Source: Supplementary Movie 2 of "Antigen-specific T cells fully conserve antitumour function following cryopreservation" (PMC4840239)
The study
The authors compare mouse tumour-reactive CD8+ T cells that were frozen during culture and later thawed with freshly isolated ones, testing activation, killing, cytokine release, movement in 3D and action against tumours in mice.

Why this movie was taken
It is one of four movies of T cells in a 3D collagen gel (cryopreserved or fresh T cells, with target or non-target tumour cells). This one has cryopreserved effector T cells from GFP-Lifeact x OT-I mice (green, labels F-actin), mixed 1:1 with EL-4 lymphoma cells labelled with the dye CMTMR (magenta). The EL-4 cells were pulsed with SIINFEKL, the peptide OT-I T cells recognise, so they are targets. Single panel: a maximum intensity projection of a confocal stack (about 65 µm deep, 1.6 µm steps) inside a drawn bounding box. The printed clock (h:mm:ss) runs from 0:00:00 to 0:59:35, about 25 s per frame; the methods state 20 s. Scale bar 50 µm.

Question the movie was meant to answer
How do cryopreserved T cells move and behave around tumour cells carrying their antigen in a 3D gel over an hour?

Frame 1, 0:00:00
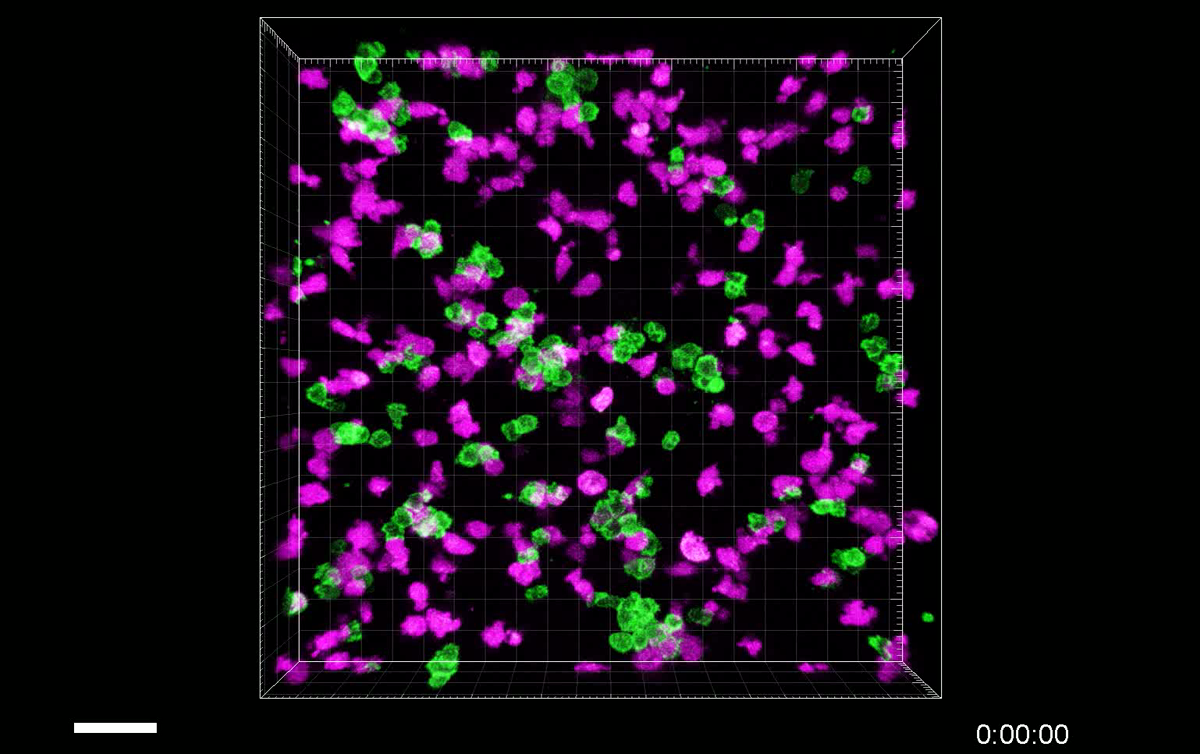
Cytotoxic T cells that were frozen and thawed are sharing a collagen gel with lymphoma cells that carry their antigen, and many already seem engaged at the first time point. Each OT-I receptor recognises SIINFEKL on the MHC class I molecule H-2Kb, which EL-4 cells display. In other work, an effector T cell crawls by actin flow until receptor signalling stops it; LFA-1 then grips the target, actin spreads into a synapse and clears from its centre, and granules deliver perforin and granzymes. The movie tests whether thawed cells still search, stop and hold on.

Lifeact outlines most T cells as a bright cortical shell, so their actin cortex looks intact after thawing. Many T cells are rounded rather than stretched for migration, and they sit in groups of several against EL-4 cells, as expected of antigen-arrested cells, although T cells can also stick to one another through LFA-1 and ICAM-1. These groups probably formed during mixing and gelling. Where the two labels overlap, cells may only lie at different depths, since the stack is projected. Many EL-4 cells have no T cell beside them; they keep their CMTMR, and some are elongated or bear protrusions, so they are probably alive. Motility and killing cannot be judged yet.

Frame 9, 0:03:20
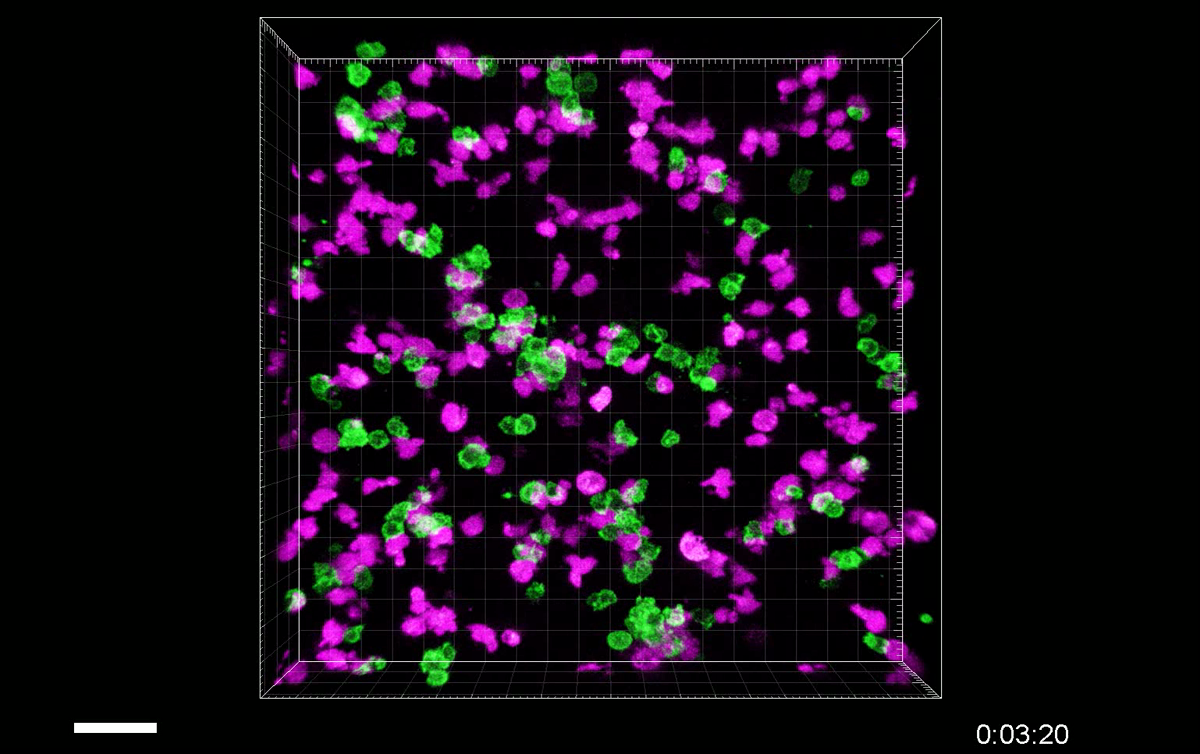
Most of the thawed T cells behave as antigen-arrested cells: over 200 s they stay in the same groups against EL-4 cells, shifting by about a cell diameter or less and reshaping their Lifeact-labelled cortex. In other work, uncommitted effector T cells in collagen cover several micrometres per minute, so this confinement fits a receptor-driven stop with LFA-1 adhesion, though the gel or T cell-T cell adhesion could also hold them.

The groups are not frozen. T cells in the upper-left group change places around an EL-4 cell, a compact group near the centre loosens into a short chain, and T cells at the edge of the large lower cluster separate from it. The thawed cells can therefore still remodel actin and change contacts, perhaps while scanning neighbouring targets.

EL-4 cells also stretch, round up and shift, including unattached ones, supporting the earlier view that many are alive; some contacts may therefore begin with target movement. No clear killing is visible yet.

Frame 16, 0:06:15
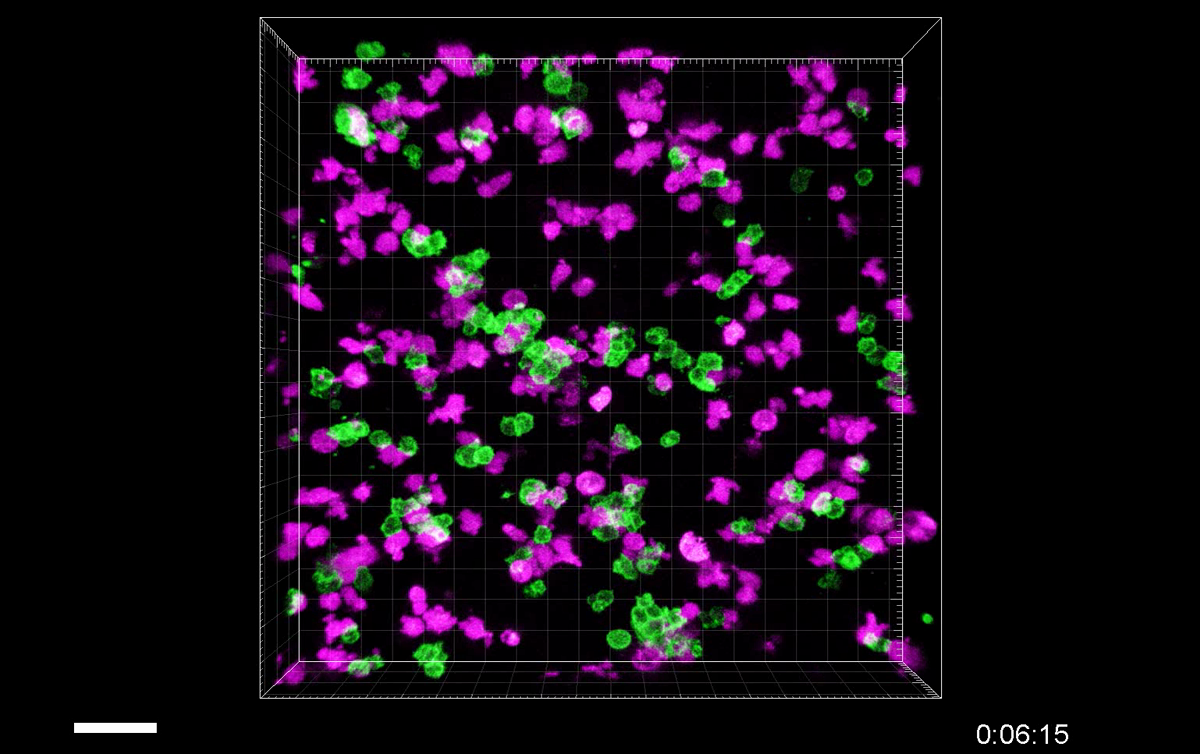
The thawed T cells are mostly holding their targets and tightening the existing contacts instead of searching. Over these 175 s most shift by no more than about one cell diameter. In the upper-left group and in one near the top centre, the Lifeact-labelled T cells draw into a more compact shape that partly encloses EL-4 signal, as if spreading over a target. That would fit actin-driven spreading strengthened by LFA-1, but overlap in depth could also produce it, and the synapse itself is not resolved.

Some T cells remain polarised. One to the right of the centre changes from an angular, compact cell to an elongated one within about 100 s and keeps that shape, while an EL-4 cell comes close to one end. The T cell hardly travels, so the approaching target seems to help make this encounter.

Many unattached EL-4 cells keep changing shape and position. Engaged targets show no clear CMTMR loss or breakup, so killing remains undemonstrated.

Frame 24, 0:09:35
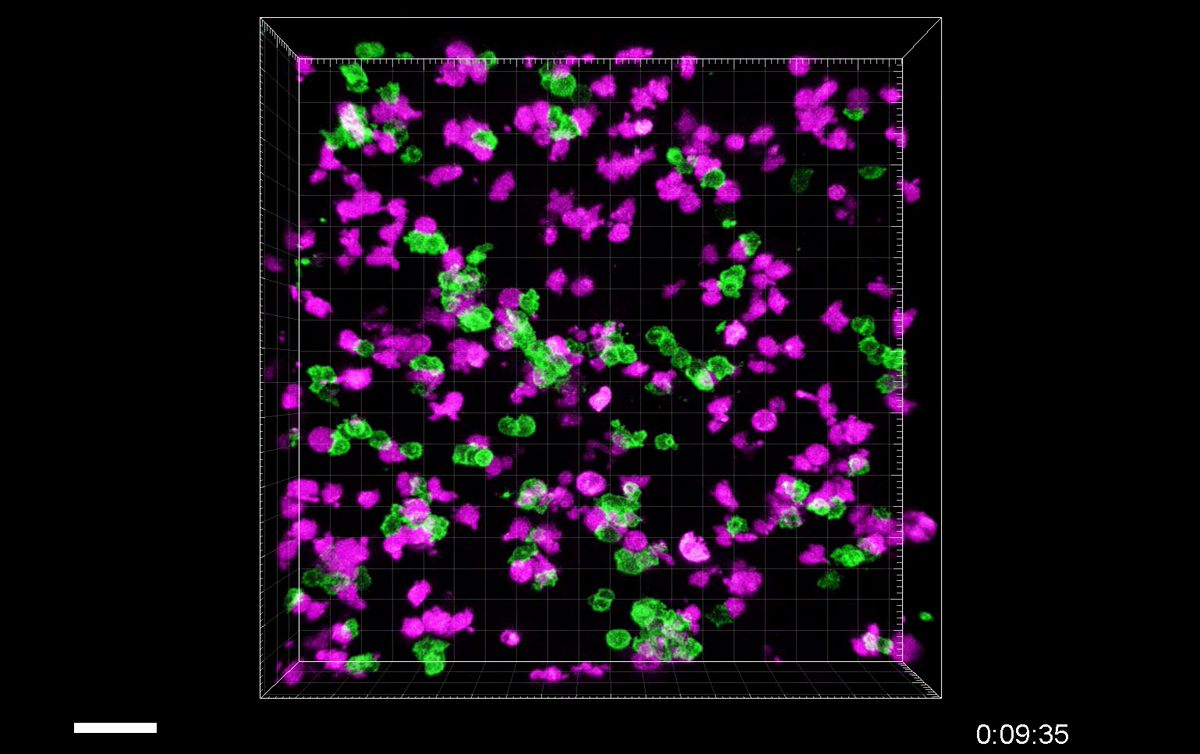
The thawed T cells are redistributing among nearby targets while staying local, so arrest here does not mean immobility. In the central cluster, the T cells bridging to its left side detach within about 75 s, then move up against the neighbouring T cell-EL-4 group. Those left behind draw into a narrow band along EL-4 cells. Releasing some contacts while keeping others probably reflects local actin remodelling and LFA-1 turnover, although pulling by moving EL-4 cells could contribute.

The partial enclosure near the top centre was short-lived: that T cell now lies compactly between EL-4 cells, so it was not stable spreading over one target. The polarised T cell right of centre also shortens, perhaps slowing against the adjacent EL-4 cell. In the upper-left group, a T cell extends outward while the bright EL-4 signal persists.

EL-4 signal beside the group just right of the central cluster becomes grainy and uneven. Farther right, a round EL-4 cell with a T cell against it loses its smooth outline and puts out a small lobe by about 0:08:45. Either could be early blebbing, but overlap prevents calling it killing.

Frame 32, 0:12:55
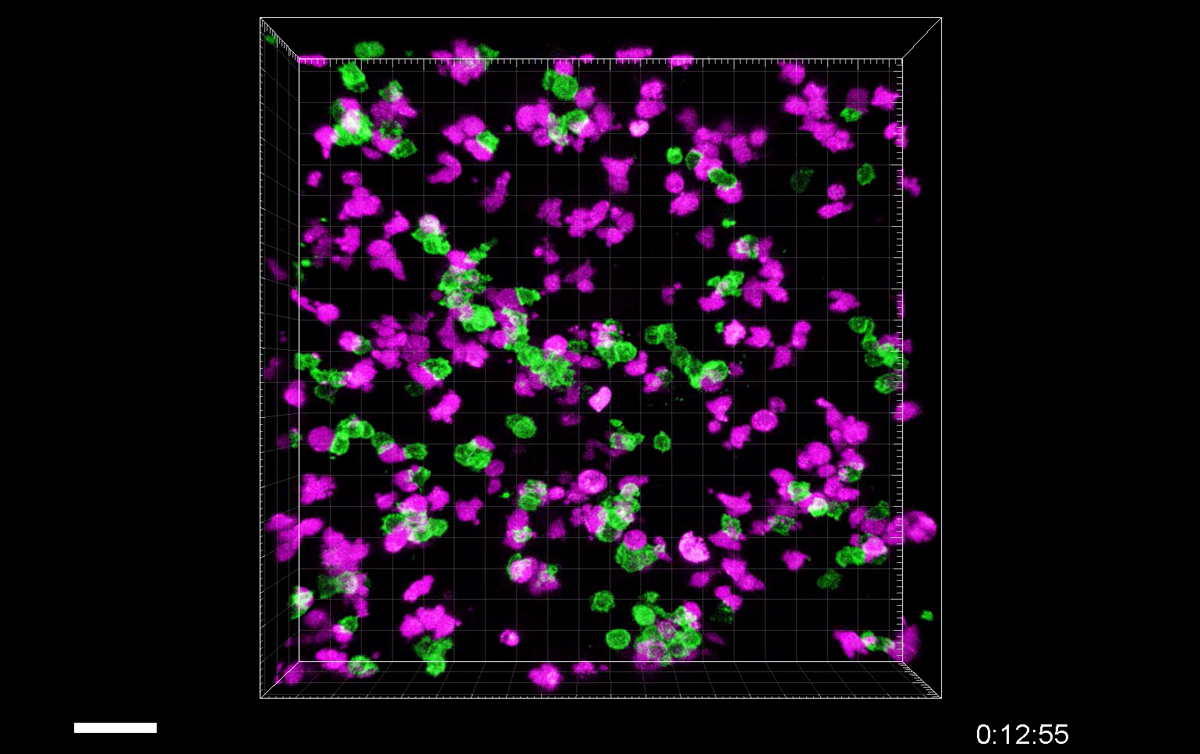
The thawed T cells keep their arrested, local behaviour but now mould themselves against targets. In the upper-right group, a rounded T cell stretches into a flattened shape between EL-4 cells within about two minutes and stays that way, suggesting adhesion-supported spreading. Below it, another extends toward an EL-4 cell over roughly 75 to 100 s, then shortens again with that target's signal overlapping it. This sequence could be actin-driven protrusion followed by contraction onto a target, although the EL-4 cell is moving too and could have closed the gap.

T cells in the large lower cluster spread apart slightly, exposing more EL-4 signal among their Lifeact shells, while the T-cell chain right of the central cluster remains linked. Its persistence, with few targets along it, keeps T cell-T cell adhesion plausible as a cause of grouping.

The uneven EL-4 signal beside the central cluster remains grainy without clearly breaking up further, leaving early blebbing unproven. No engaged target shows convincing CMTMR loss, so sustained contact is evident but killing is not.

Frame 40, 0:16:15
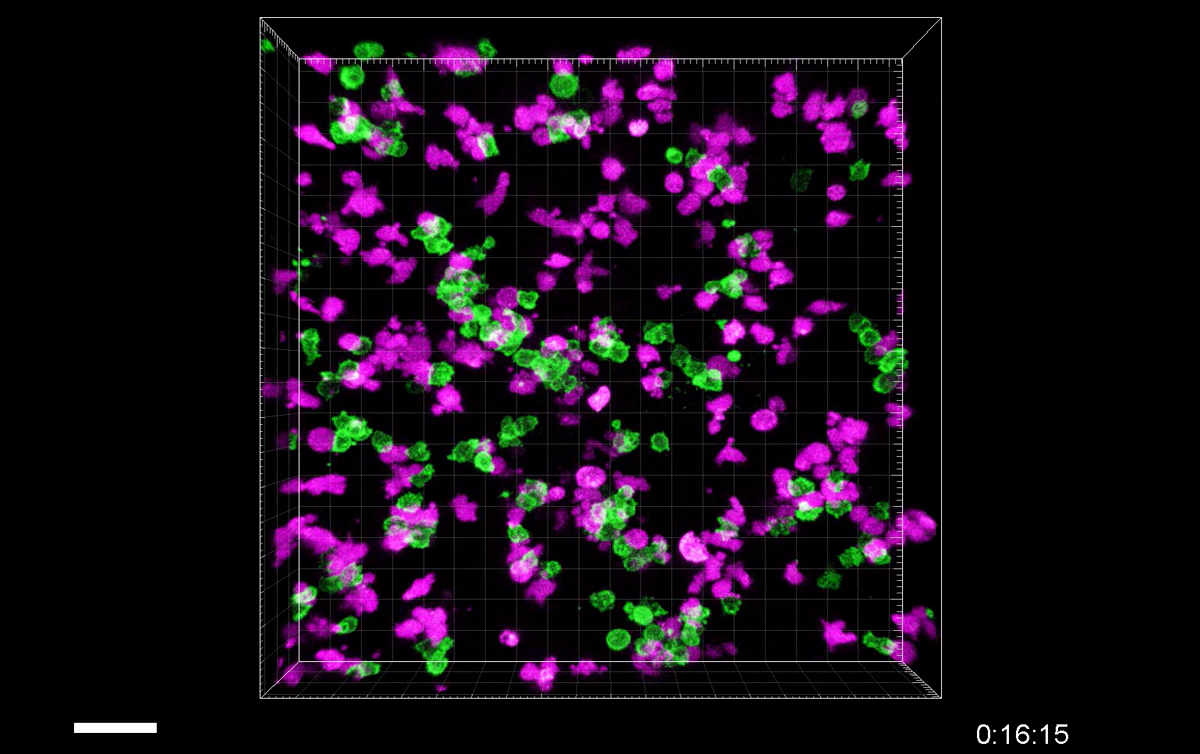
The thawed T cells keep probing targets without leaving their neighbourhoods, and one wraps and then uncovers a target within minutes. At the far end of the chain right of the central cluster, a T cell's Lifeact signal surrounds EL-4 signal by 0:14:10 and still does at 0:15:00; by 0:15:50 the T cell is drawn to one side and the EL-4 cell is exposed, dim but intact. This looks like actin spreading followed by retraction, though sliding past each other in depth would look similar. This part of the chain is therefore target-engaged, which weakens T cell-T cell adhesion as its sole explanation.

Elsewhere, T cells gather more closely around EL-4 cells in the lower-right group, while the compact T cells above the large lower cluster loosen. In the upper-left group, the bright overlapping signal shrinks late in the interval. That could be target damage, but separation or rotation of the cells is equally plausible, and no breakup is visible, so killing remains unproven.

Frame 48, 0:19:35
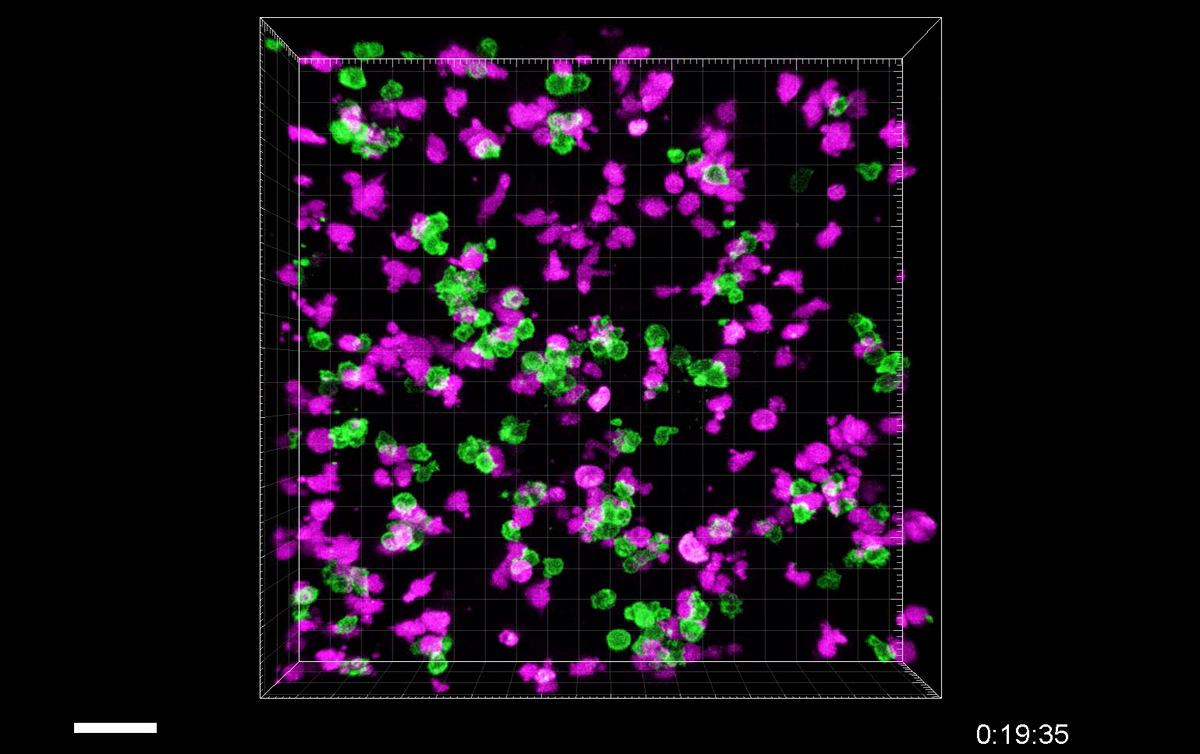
Three thawed T cells now show arrangements resembling the early stage of target engagement: each ends with its Lifeact cortex forming a ring over EL-4 signal. In the chain above the central cluster, a T cell beside a round EL-4 cell slides about one cell diameter onto it by about 0:18:20, then forms a ring around its signal by 0:19:10. In the upper-right group, the T cell flattened between EL-4 cells opens into a ring by 0:17:55 and is still ring-like, though more compact, at the end. In the lower-left group, a third ring appears over EL-4 signal by about 0:18:20 and is still there at 0:19:35. Actin clearing from the middle of a contact would look like this, but so would a cortical shell lying above or below a target in this projection, so these are only candidate synapses.

The EL-4 cell partly enclosed further along the chain loses visible area, probably by being covered or shifting. No target clearly breaks up, and the grainy EL-4 signal near the central cluster remains ambiguous.

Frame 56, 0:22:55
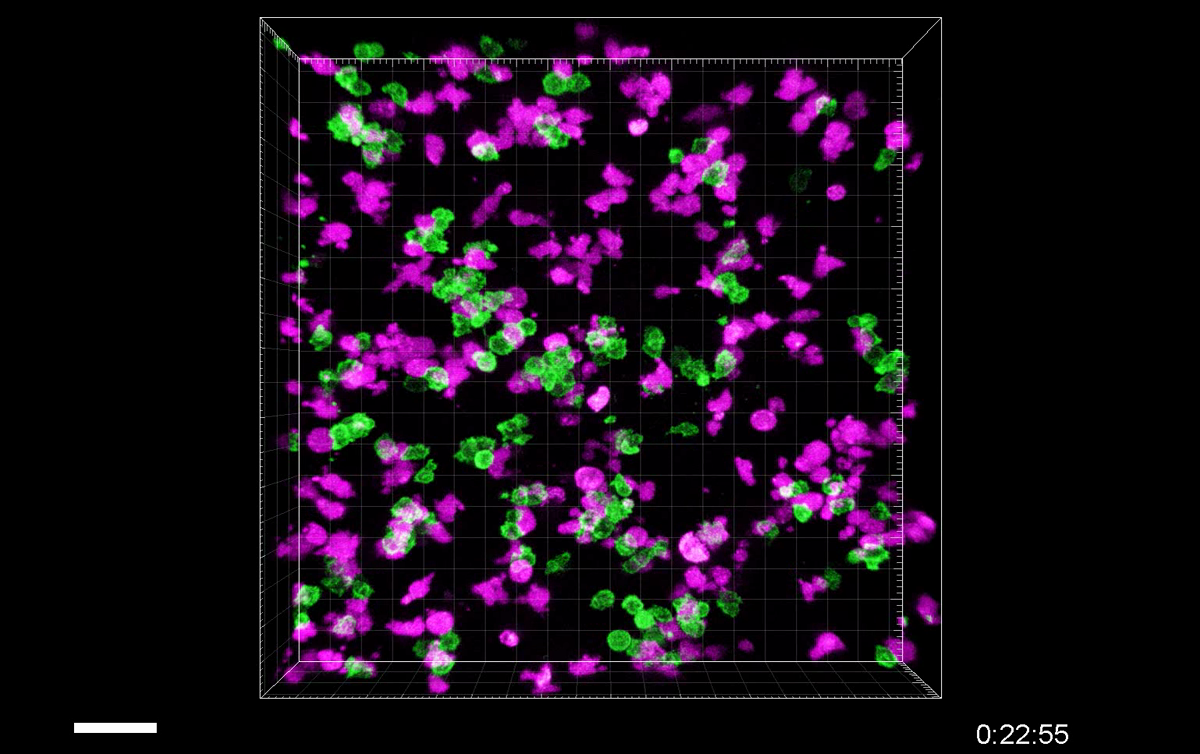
The thawed T cells are both holding on and letting go, so ring-like contacts differ in how long they last. In the upper-right group, the Lifeact ring over EL-4 signal persists, now about five minutes after it opened, as a neighbouring T cell stretches and moves against the same EL-4 group. In the chain above the central cluster, however, the candidate synapse is brief: the T cell slides off from about 0:21:15 and elongates toward neighbouring T cells, leaving its EL-4 cell visible and intact. That could be a brief scan without full arrest, or simply overlap in depth.

Right of centre, a T cell stretches toward the adjacent EL-4 cell and forms a ring-like outline over it by 0:22:30, while another T cell trails behind. Below, a T cell without an obvious target elongates and moves roughly 10 µm by about 0:21:15, then pauses, showing that thawed cells can still crawl. No target visibly breaks up.

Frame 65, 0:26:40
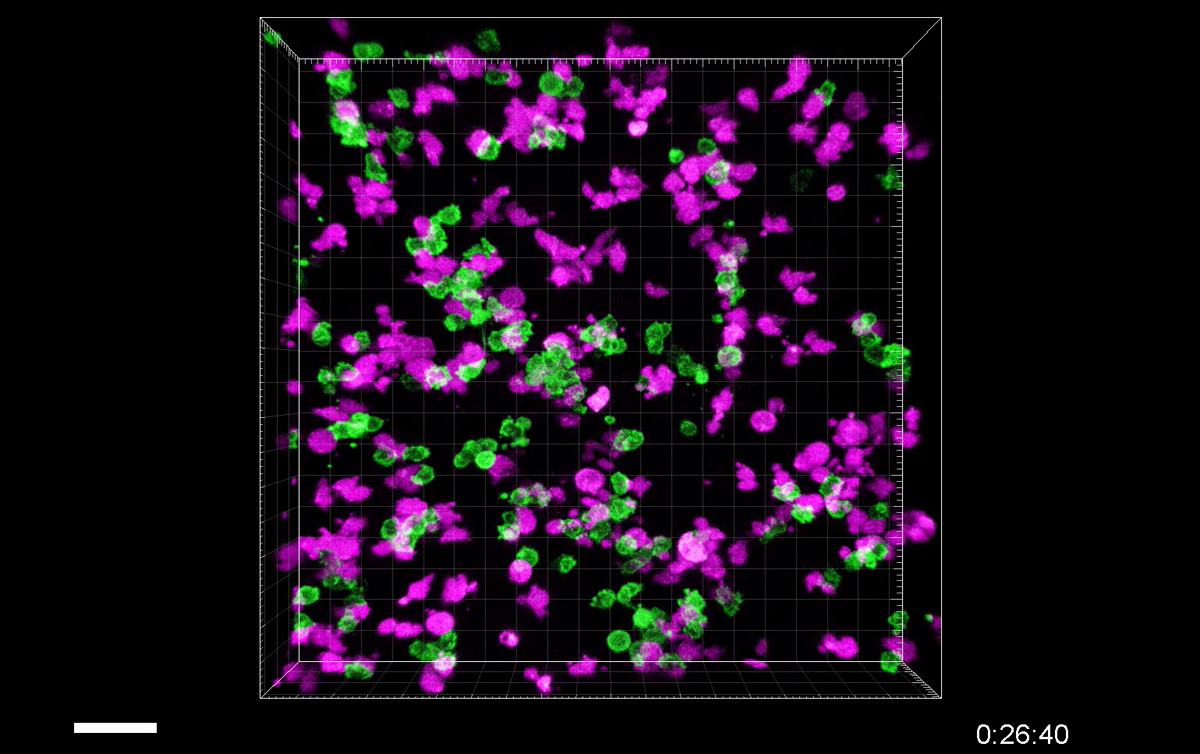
The thawed T cells are keeping some contacts while regrouping around others, and one leaves its group and heads for new targets. From about 0:24:35, a T cell at the lower edge of the upper-left group elongates and crawls roughly 10 µm toward a separate EL-4 group, almost touching it by 0:26:40, so its hold was reversible. The rest of that group opens out, leaving a bright EL-4 cell visible and apparently intact; this favours separation or rotation over target loss as the reason its overlap shrank earlier.

At the left of the central cluster, a T cell stays round until about 0:24:10, then flattens against the neighbouring EL-4 cell and ends as a bright Lifeact crescent along it. This looks like adhesion-supported spreading, though its timing alone cannot show receptor signalling. A thin Lifeact-labelled strand lies between this T cell and the group above, possibly a membrane tether or retraction fibre.

The upper-right ring persists, now nearly nine minutes after opening, and the T cell at the chain's far end still outlines its EL-4 cell, both consistent with stable engagement. The T cell that crawled without a target has rounded up, so its migration was intermittent.

Right of the central cluster, EL-4 cells with a T cell against them form one mass edged by small lobes. This could be blebbing, but killing remains undemonstrated.

